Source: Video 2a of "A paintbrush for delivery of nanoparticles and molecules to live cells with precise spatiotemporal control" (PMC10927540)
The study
The authors build a "μkiss" brush from two glass micropipettes side by side. One injects a reagent and the other sucks it back, so that the liquid is meant to stay in a small envelope at the tips. They test it on synthetic membranes and on live cells.

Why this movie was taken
It is the continuous ("extended") delivery test on a live COS-7 cell at room temperature. Pipettes with 6 µm openings are placed about 2 µm from the edge of the cell. The reagent is cholera toxin subunit B tagged with Alexa Fluor 488 (CTxB-AF488), which binds the membrane lipid GM1. Grayscale is label-free confocal iSCAT (interferometric scattering); the overlaid colour is CTxB-AF488 fluorescence, called purple in the caption, though orange-yellow also appears (colour scale not given). The pipette tips are at the bottom of the frame. The dashed line marks where the authors measured fluorescence intensity. The printed clock runs from 0 to 917 s over 100 frames, about 9 s apart if evenly spaced. No scale bar.

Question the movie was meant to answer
Where does CTxB-AF488 signal appear on the cell during continuous local delivery, and how does its distribution change with time?

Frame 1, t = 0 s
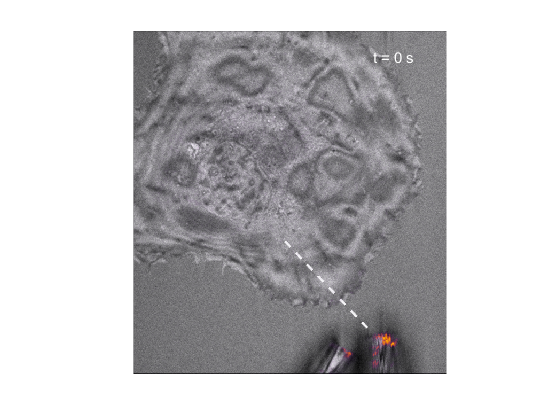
The COS-7 cell, a fibroblast-like monkey kidney line, lies flat on the glass, its plasma membrane a continuous fluid sheet over cytoplasm and cortex. GM1 sits in the outer leaflet of that sheet, exposed to the medium. CTxB is a pentamer that can hold up to five GM1 molecules, so it binds tightly; in other COS-7 cells the complex diffuses slowly and is partly endocytosed (PMC3325267). Feeding CTxB to one edge therefore asks whether label stays where it lands, spreads within the membrane or is taken inside. Reagent escaping the envelope could also label distant membrane directly, so spread alone will not prove lateral diffusion.

At 0 s the cell looks intact and well attached: its margin facing the pipettes is fringed with short protrusions, and parallel bands probably representing actin bundles run along the opposite flank. Dark bodies crowd a rounded central compartment nearly 20 µm across, perhaps the nucleus or organelles packed beneath it. The nested closed contours probably reflect interference from membrane height, so I would not call each an organelle. A faint glow covers the whole cell before any delivery, probably autofluorescence or reflected light rather than CTxB, and the nearest edge is no brighter than the rest. Stronger signal is confined to the pipette tips, where it could be reagent, toxin stuck to glass or scattered light.

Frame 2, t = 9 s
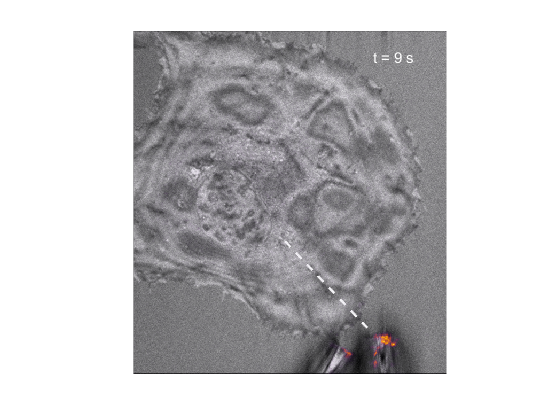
The cell has been carried toward the brush, almost certainly by moving the stage. Its margin, its interior contours and the rounded central compartment all shift together by about 6.6 µm while the pipettes stay put, far too much for a COS-7 cell to crawl in 9 s. Its outline and marginal protrusions keep their form, so there is no sign that it rounds up or detaches.

The nearest membrane now lies beside the tips, yet shows no clear CTxB signal; label remains at the tips, with no haze in the liquid between tip and cell. Either delivery has not yet begun, or too little toxin has bound to detect. The dashed line did not move with the cell, so it now samples different membrane from that at 0 s.

The rounded compartment now has a sharper outline, and its dark bodies look crisper, probably from a slight focus change. A sharp outline and rippled underside are how confocal iSCAT shows the nuclear envelope in other work (PMC10081331), so this is probably the nucleus or the cytoplasm just beneath it, though nothing here labels it.

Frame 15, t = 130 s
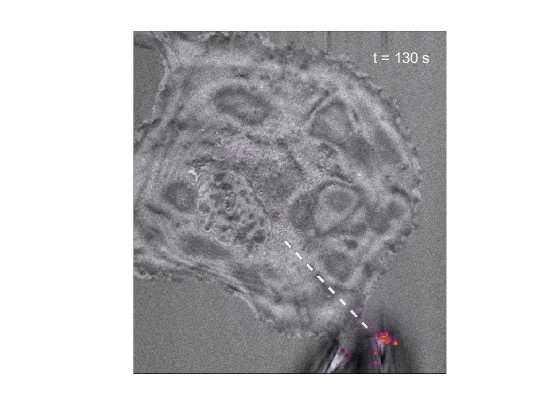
CTxB delivery appears to begin now. The margin beside the brush stayed unlabelled for about two minutes; then, between about 120 and 135 s, a faint haze spreads through the liquid around one tip, which marks it as the probable injector. A faint CTxB signal appears on the nearest membrane, at the outer end of the dashed line, at the same time. The long wait therefore most likely reflects late release of reagent rather than slow binding. Bound pentamers building up on GM1 would produce the patch, and so would free toxin in the envelope, which should wash away rather than persist. It is weak and new. No clear label lies deeper in the cell, so spread and uptake are not yet seen.

The cell stays spread beside the brush, and its large interference contours largely persist. Its marginal protrusions are subtly remodelled, probably by ordinary actin turnover, and a dark patch near the far flank divides, suggesting a small local change in height. Dark bodies in the probable nucleus have shifted somewhat since 9 s.

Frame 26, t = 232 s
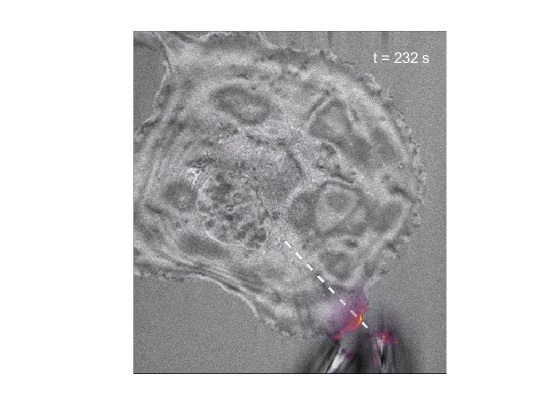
CTxB is now clearly accumulating on the cell, as expected of binding rather than passing reagent. The faint patch strengthens by 148 s, and by 167 s the margin facing the tips carries a bright rim, which persists and lengthens along that edge. The overlay seems to be scaled to each frame's brightest point, which makes the tips look dimmer as the rim brightens. Judged against the cell's own faint glow, tip signal and haze instead rise after 130 s and are nearly steady from about 190 s. Label climbing on the cell under a nearly steady supply fits pentamers held by several GM1 molecules. Part of the rim's brightness may come from folded or edge-on membrane.

Behind the rim, a weaker, smooth label extends inward, halving within about 5 µm and detectable to about 7 µm. Slow lateral diffusion of toxin-GM1 complexes fits that gradient, but the envelope could also be labelling the upper surface directly. No discrete puncta separate from the edge, so uptake is not shown. Distant margins remain unlabelled, so delivery is still local.

The cell stays spread. Dark bodies in the probable nucleus merge into larger patches and rings while most interference contours elsewhere hold their form, so the change is at least partly local.

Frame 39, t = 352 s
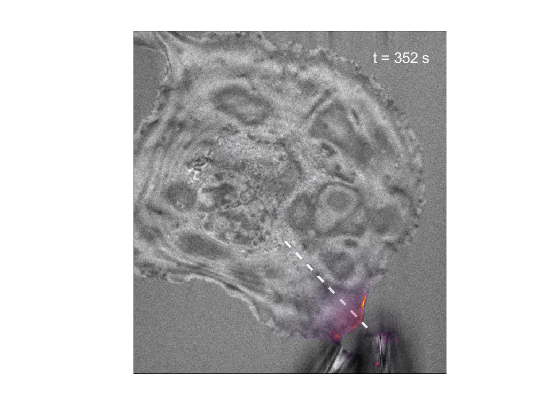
CTxB is still loading onto the cell, and its label reaches further into the membrane. Against the cell's own faint glow, label near the fed edge about triples between 232 and 352 s in a steady climb, and its detectable depth along the dashed line doubles from about 7 to 14 µm. It also extends along the margin on both sides, still fading with distance. The reagent haze beside the injecting tip rises by only about a third, so a denser cloud is a poor explanation. A sustained supply at the edge plus slow lateral diffusion of toxin-GM1 complexes fits better, although gradual binding at the envelope's weak fringe could look similar.

The rim itself changes: its ragged edge becomes smoother, and a second stretch on the neighbouring flank brightens about 2.5-fold until it outshines the part by the dashed line. Diffusion from a fixed source should not build a new peak, so membrane there has probably folded or turned edge-on, or the flow has shifted slightly. Farther up that flank a small point of the margin fills out, probably by actin-driven protrusion.

No separate puncta appear, so uptake remains unshown, and distant margins stay unlabelled. The cell remains spread, and the probable nucleus acquires a broad dark patch on one side.

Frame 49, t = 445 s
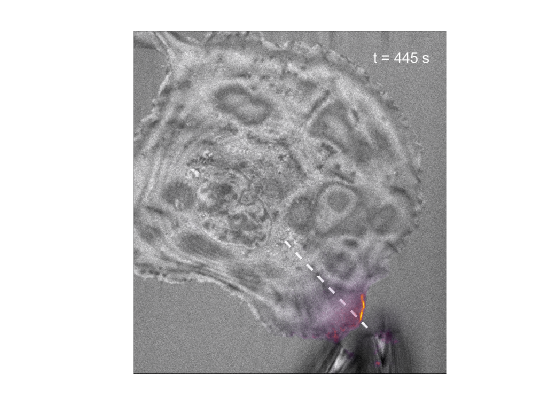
CTxB keeps loading and its label now spreads faster than the edge brightens. Against the cell's own glow, signal at the fed edge and at the corner by the other tip changes little after about 390 s, while membrane about 15 µm inside gains roughly half and both adjoining margins gain more. The detectable depth along the dashed line grows from about 14 to 17.5 µm. The strongly labelled rim lengthens along the flank and reaches the dashed line; because it is the brightest feature, the corner only seems to fade beside it. Faint label along the adjoining margin forms separate spots, probably folded or edge-on membrane at small protrusions.

Spread from an edge held near constant is what lateral diffusion predicts. The depths since label appeared fit a diffusion coefficient of very roughly 0.1 µm²/s, close to the 0.17 µm²/s measured for CTxB in COS-7 cells at 37 °C (PMC3325267). The visible reagent haze fades within about 10 µm of the injecting tip, so direct binding from it is a poor explanation for the deepest label, though toxin too dilute to see is not excluded.

No clear interior puncta indicate uptake, and distant margins stay unlabelled. The cell remains spread. The probable nucleus keeps changing its internal pattern gradually, more than the contours around it.

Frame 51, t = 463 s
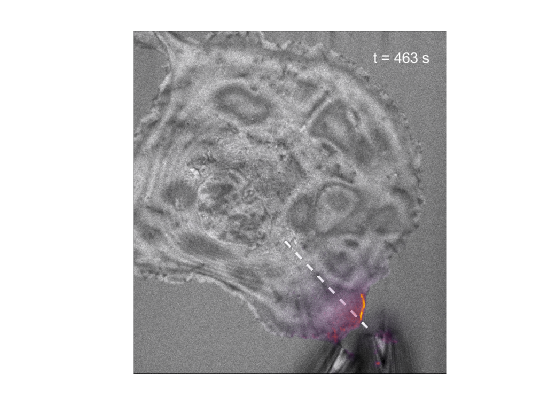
CTxB labelling barely changes over these 18 s. The brightest rim stays on the edge beside the brush, and the smooth label behind it fades inward to about the same depth. Slow toxin-GM1 complexes would be expected to alter a gradient built over minutes only slightly in this time. A steady reagent envelope could look equally stable, so this pause does not separate diffusion from direct binding. There are still no clear interior puncta, and distant margins remain unlabelled.

The cytoplasm is more changeable than the label. Small dark granules between the large interference contours shift and change shape, probably organelles moving or passing through focus, which would fit a living cell. The contours keep their positions and nearly all of their form, while the pattern inside the probable nucleus has by now lost about half of its likeness to the start. A general focus shift should disturb both, so slow local change there is likelier, perhaps height changes of a rippled nuclear envelope or organelles moving beneath it. The cell stays spread.

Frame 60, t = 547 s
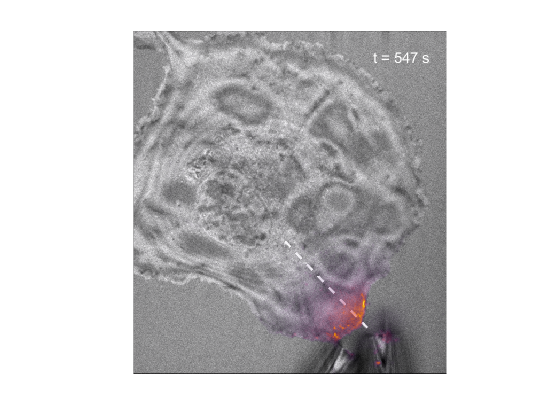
The bright rim on the fed edge breaks up while CTxB goes on spreading behind it. From about 472 s the continuous line frays into grains, and its stretch along the flank loses about a quarter of its brightness by 490 s. Labelled membrane that was folded or edge-on has probably flattened, or bound toxin has moved inward. The rest of the lobe gains steadily: the corner by the other tip by about a tenth and the membrane about 15 µm inside by about a quarter. With the rim no longer outshining it, the lobe seems to surge at 537 to 547 s, but measured against the cell's own glow its rise is gradual.

The grains run in an arc just behind the margin and round to that corner. They could be small ruffles or folds stacking labelled membrane, toxin-GM1 clusters, or early endocytic pits. They stay near the edge and none is seen moving inward, so uptake remains possible but unshown. The detectable front moves from about 17 to 21 µm along the dashed line, as expected of slow diffusion. Distant margins stay unlabelled, and the cell remains spread.

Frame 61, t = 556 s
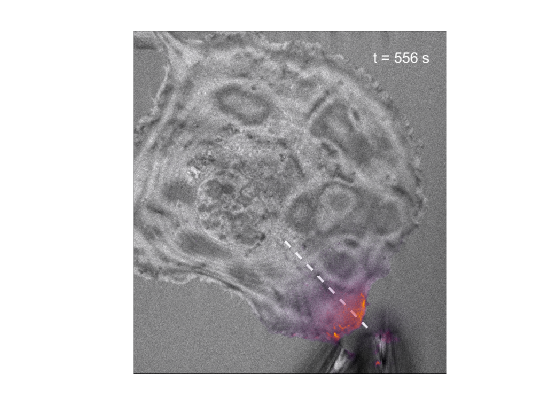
CTxB labelling is nearly steady over these 9 s. The grains just behind the fed margin persist in much the same arc, from the edge beside the dashed line round to the corner by the other tip, so they are not just single-frame noise. Their persistence fits label held on stable folds or toxin-GM1 clusters, but 9 s is too short to exclude pits or slow ruffles. None moves inward, so uptake remains unshown. The smooth label behind them reaches about the same depth, and distant margins stay unlabelled.

The label-free structure is also nearly unchanged. The probable nucleus shows a slightly crisper border, and one interference contour nearby has a lighter centre, but the pattern of both regions matches the previous frame as closely as at other times. Changes this small could be noise, organelle movement or a slight height shift. The cell stays spread.

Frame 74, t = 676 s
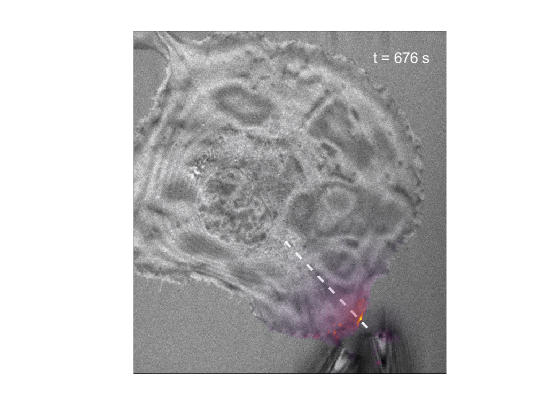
CTxB loading slows over these two minutes, and the fed edge changes shape. Against the cell's own glow, label over the whole lobe slips by about a tenth near 574 s, perhaps from a small focus or height change, and recovers by about 640 s. The detectable front hardly moves beyond 22 µm. From about 650 s a short, bright streak forms where the dashed line meets the margin, probably newly folded or edge-on membrane. By 676 s it outshines everything else, so the grains and the corner by the other tip look dim although their label is about as strong as at 556 s. The grains persist in much the same places, which fits folds or clusters anchored near the edge; no grain can be followed inward.

The margin itself advances: by 676 s a weaker labelled strip about 1 µm wide lies outside the old bright line on the flank, so that line is probably a fold or ridge behind a newly extended edge. A short labelled spike, probably a filopodium, stands on the fed margin between about 584 and 658 s. Actin-driven protrusion is the likely cause of both.

Distant margins stay unlabelled and the cell remains spread, with fine protrusions on its lower-left margin, probably filopodia or retraction fibres. The pattern inside the probable nucleus goes on changing gradually.

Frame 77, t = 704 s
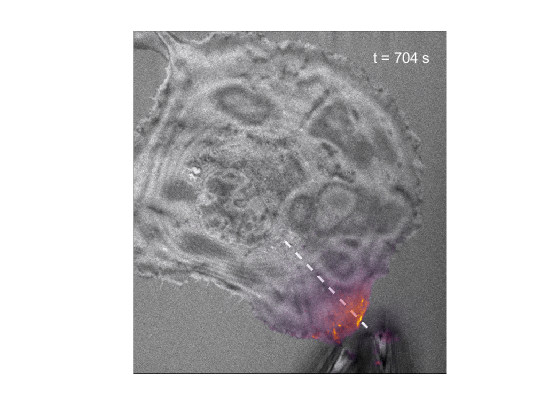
CTxB on the fed lobe rises modestly, by about a tenth against the cell's own glow between 676 and 704 s, as loading onto free GM1 resumes or the edge settles back into focus. The bright spot where the dashed line meets the margin lengthens into a streak without outshining its surroundings as strongly, so grains at the corner by the other tip and the membrane between stand out again. The broad brightening seen by eye is therefore mostly a change in contrast with that streak, and it is not evidence of toxin leaving and rebinding.

The rise is similar at the corner, on the flank and about 15 µm inside. Such an even change within 28 s is too coordinated for lateral diffusion alone; a slightly stronger supply or a small focus or height shift would fit. The streak probably marks folded or edge-on membrane.

Farther in, the front stays near 22 µm, no punctum can be followed inward, and distant margins stay unlabelled. The cell remains spread, and the probable nucleus shows broader curved bodies than before, part of its gradual change.

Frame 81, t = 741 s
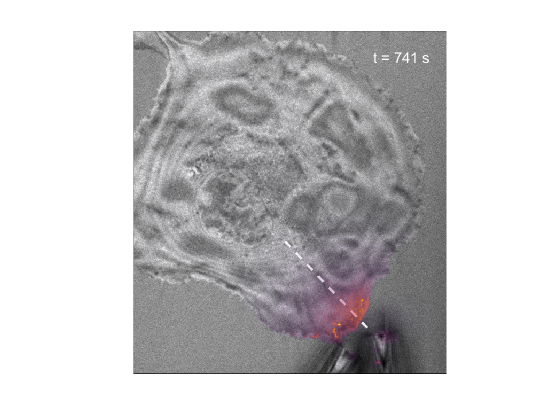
The bright streak on the fed edge disappears while CTxB over the rest of the lobe holds or still gains slightly. The streak where the dashed line meets the margin is strong at 713 s and gone by 741 s, leaving a broad even label and small spots along the flank. Because toxin held by several GM1 molecules should leave slowly, unbinding is a poor explanation for so local a loss. A labelled fold flattening, or edge-on membrane moving out of focus, is more likely. Bleaching is unlikely, since neighbouring membrane does not dim.

Against the cell's own glow, the membrane about 15 µm inside and the neighbouring flank each gain a little, and the front stays near 22 µm, so this half-minute adds only slight spread. A compact bright grain sits apart from the others, about 3 µm inside the margin near the other tip. No punctum moves inward, and distant margins remain unlabelled.

The cell stays spread, and the probable nucleus loses some internal definition while the contours around it keep their form.

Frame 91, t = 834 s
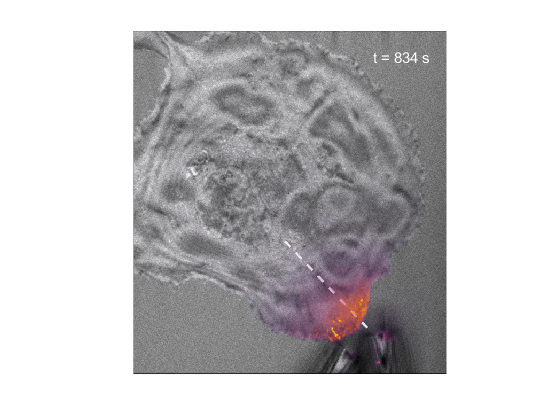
A discrete CTxB grain now leaves the edge, the first sign that labelled membrane may be moving inside the cell. It sat almost still about 3 µm inside the margin, near the other tip, from 750 to 790 s. It then moved about 3.4 µm deeper within about 10 s, paused until about 808 s, and drifted most of the way back by about 830 s. A stationary spot that suddenly runs inward and returns fits an endocytic vesicle or tubule carried by motors. CTxB is endocytosed in other COS-7 cells (PMC3325267), but a toxin-GM1 cluster wandering in the membrane, or a moving surface fold, could do the same. Nothing here shows that it has left the surface, and the other grains stay near the margin.

Meanwhile loading continues smoothly. Against the cell's own glow the lobe gains under a tenth, the membrane about 15 µm inside nearly a fifth and the neighbouring flank about a third. The dimming at 815 s is shared by unlabelled background and is not a loss of toxin. The detectable front reaches about 24 µm, close to the probable nucleus, as slow diffusion would predict. The lower-left margin looks smoother, suggesting that small protrusions have retracted or left focus.

Distant margins stay unlabelled and the cell remains spread. The probable nucleus goes on changing its pattern gradually.

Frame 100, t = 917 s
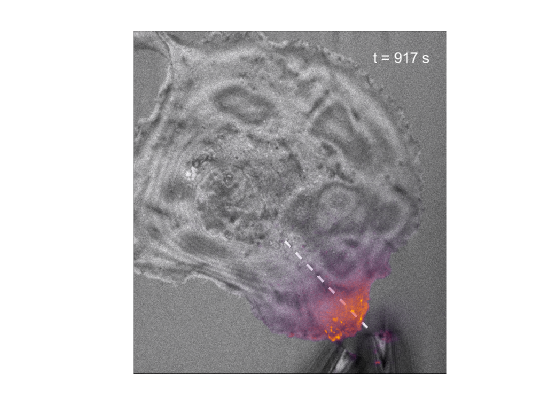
CTxB at the fed edge is close to a plateau as the movie ends, while the label farther in is still rising. Against the cell's own glow the lobe gains only about 4% from 834 to 917 s, but the membrane about 15 µm inside and the neighbouring flank gain about a tenth or more. The detectable front reaches about 26 µm, near the border of the probable nucleus. The softening at 852 to 862 s is shared by the background, so it is not toxin leaving. By 917 s the grains near the margin stand out as more separate spots. They could be folds, toxin-GM1 clusters or endocytic pits; the one that made the inward excursion stays near its starting place, so lasting uptake is not shown.

Over the thirteen minutes since label appeared, its depth has grown roughly with the square root of time, as diffusion from a maintained edge predicts, with a coefficient of very roughly 0.1 µm²/s. The reagent haze also grows somewhat, but it fades far short of the front. Slow toxin-GM1 diffusion from a sustained local supply is therefore the better explanation; binding of toxin too dilute to see is not excluded. Distant margins stay unlabelled.

The cell stays spread, with no obvious sign of damage from prolonged delivery.

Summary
CTxB is a pentamer that binds GM1 in the outer leaflet, so local delivery turns one edge of the COS-7 cell into a sustained source of label. At 0 s the cell carries no clear CTxB, and by 9 s it has been moved about 6.6 µm to the brush, almost certainly by the stage. Reagent haze at the injecting tip and faint label on the nearest membrane appear together at about 120 to 135 s. A bright rim marks the fed edge from 167 s, with a graded signal behind it. Label near the edge rises quickly until about 390 s, then more slowly, while the gradient keeps broadening. The rim frays into grains from about 472 s, and one grain makes a brief inward excursion near 800 s. The overlay seems to be scaled to each frame's brightest point, so the apparent fading at 676 s and 815 s is mostly not loss of toxin. Against the cell's own faint glow, the label rises almost throughout, apart from a dip of about a tenth near 574 s. Sustained binding with slow lateral diffusion of toxin-GM1 complexes probably explains the gradient. The cell stays spread, with no obvious damage.

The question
CTxB appears first and stays strongest on the edge facing the pipettes, then forms a gradient fading inward and along both adjoining margins. Its detectable depth along the dashed line is about 7 µm at 232 s, 14 µm at 352 s, 21 µm at 547 s, 22 µm at 704 s and 26 µm at 917 s. The edge nears a plateau while the interior still gains, and distant margins remain without clear label. The depth grows roughly as the square root of time, giving very roughly 0.1 µm²/s, close to the 0.17 µm²/s reported for CTxB in COS-7 cells at 37 °C (PMC3325267). Visible reagent fades within about 10 µm of the injecting tip, so it does not explain the deepest label. Binding of toxin too dilute to see, and a changing edge, could still contribute. One moving grain makes uptake possible but does not show it. Without a colour scale, absolute amounts cannot be read off.

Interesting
1. The margin extends about 1 µm beyond the old bright line on the fed flank by 676 s, and a nearby point of the flank fills out by a similar distance. This could be actin-driven protrusion, perhaps promoted by flow or toxin, or ordinary edge movement. Confidence is moderate in the shape change, low in its cause. Compare toxin-free flow, using an actin reporter.

2. One CTxB grain sat still for about 40 s, moved about 3.4 µm inward within about 10 s, then drifted most of the way back by about 830 s. It could be an endocytic carrier moved by motors, a GM1 cluster or a surface fold; most other grains stay at the margin. I am confident that it moved, but not what it is. Image a general membrane dye and clathrin or caveolin markers alongside CTxB, test accessibility with a surface quencher, and depolymerise microtubules. Bleaching a patch after delivery stops would measure diffusion.

3. The probable nucleus changes its internal pattern gradually and without returning, far more than the contours around it, so focus fluctuation alone is a poor explanation. Height changes of a rippled nuclear envelope, or organelles moving beneath it, are likelier; slow focus drift may contribute. Confidence is moderate that the change is local, low in its cause. Test it with a lamin or DNA label, focus lock and z-stacks.

